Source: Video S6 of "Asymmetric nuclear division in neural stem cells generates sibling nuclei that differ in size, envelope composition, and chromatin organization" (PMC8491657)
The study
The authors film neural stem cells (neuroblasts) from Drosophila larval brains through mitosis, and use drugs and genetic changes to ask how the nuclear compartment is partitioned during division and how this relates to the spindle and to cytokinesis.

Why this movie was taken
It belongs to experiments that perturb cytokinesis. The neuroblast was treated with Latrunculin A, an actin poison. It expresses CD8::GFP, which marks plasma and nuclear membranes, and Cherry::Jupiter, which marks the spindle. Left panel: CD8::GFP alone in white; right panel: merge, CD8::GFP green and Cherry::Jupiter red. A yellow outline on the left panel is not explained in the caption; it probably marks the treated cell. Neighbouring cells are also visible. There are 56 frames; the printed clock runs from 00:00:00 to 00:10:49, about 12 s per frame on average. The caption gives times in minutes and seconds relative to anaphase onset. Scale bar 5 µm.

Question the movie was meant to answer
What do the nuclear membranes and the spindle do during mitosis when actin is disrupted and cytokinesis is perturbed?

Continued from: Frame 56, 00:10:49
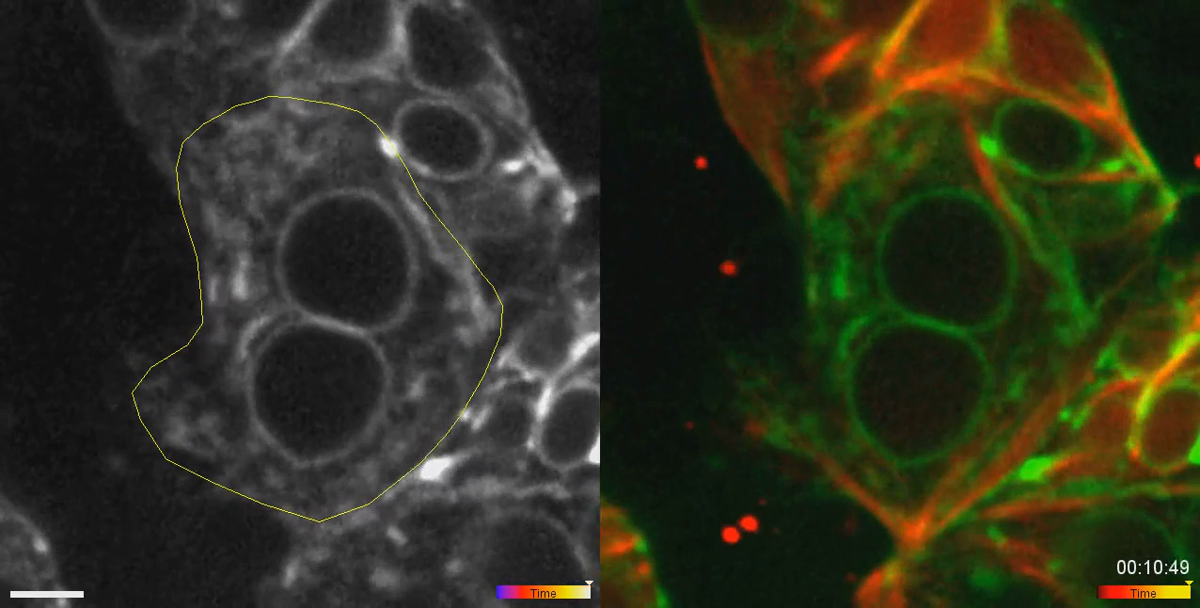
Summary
The neuroblast divides its chromosomes inside a membrane-bounded spindle compartment, which CD8::GFP outlines around the Cherry::Jupiter spindle at 0:00. Through anaphase (0:00-1:56) the compartment lengthens from about 19 to 22 µm and slims at its middle from about 10.5 to 7 µm, while the microtubules gather into a central bundle. Dark caps at both ends probably hold the unlabelled chromatids.

Between about 2:19 and 2:50, membrane appears across the inner face of each cap. This leaves two nuclei and a middle compartment around the shrinking bundle. By 4:26 the bundle has faded to a haze, and by 5:48 the middle compartment looks open to cytoplasm. One of its flanks persists as a sheet that ends curled beside a nucleus, while the rest is lost from view, probably into interphase ER.

The nuclei are equal in size from closure, about 5 µm across, and swell in step to 9-9.5 µm wide, mainly into the space between them, probably through import and membrane addition. They touch by about 9:05 and end flattened together at 10:49, without visible fusion. No furrow passes between them, so the cell appears binucleate.

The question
Under Latrunculin A, the spindle still shortens into a central bundle and disassembles, and the nuclear membranes still elongate, close around two nuclei and let the middle compartment break down. The 2:19-3:05 frames show closure beside each cap, the 4:26-5:48 frames show the middle compartment collapsing, and 10:49 shows two closed nuclei with no plasma membrane between them. An untreated neuroblast of the same study is already furrowed by about 1:40 and has bright CD8::GFP plasma membrane between its daughters by about 4:10.

The movie therefore answers the descriptive question clearly for this cell: nuclear partition does not require visible cytokinesis. It answers the mechanism only partly. Actin and chromatin are unlabelled, one plane can miss membrane links, residual actin could still contribute, and parts of the treated cell's edge carry little CD8::GFP. The marked outline deepens by 2-3 µm in a one-sided notch beside the lobe after 5:48, long after nuclear closure, so it cannot have caused the partition.

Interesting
1. The compartment splits beside each chromatin mass, not at the equator, while its flanks buckle. Chromatin, or loss of microtubules near it, may direct sealing. I am confident about the location, less so about the cause. Label histone and ESCRT-III or a nuclear pore protein, then stabilise or locally cut the central spindle.

2. The sibling nuclei are near-equal from closure to the end, although untreated neuroblast siblings differ already at sealing and then diverge. A shared supply of cytoplasm and ER may equalise growth. Lost polarity could also matter, because Latrunculin A lets the apical protein aPKC spread basally in neuroblasts [PMC6524966]. The equality is clear in this plane; the cause is a guess. Measure volumes in 3D, with import and polarity reporters, in control and treated cells.

3. Microtubules cup both nuclei after division, but the array at the cell tip is the stronger, by roughly 1.4-fold at 5:59-7:09. In untreated neuroblasts one active centrosome stays anchored at the apical cortex while the basal one is inactive in interphase [PMC9485224], so this asymmetry may survive failed cytokinesis. My confidence is low, because neighbours' microtubules overlap both arrays, especially away from the tip. Image centrosome and apical polarity markers together.

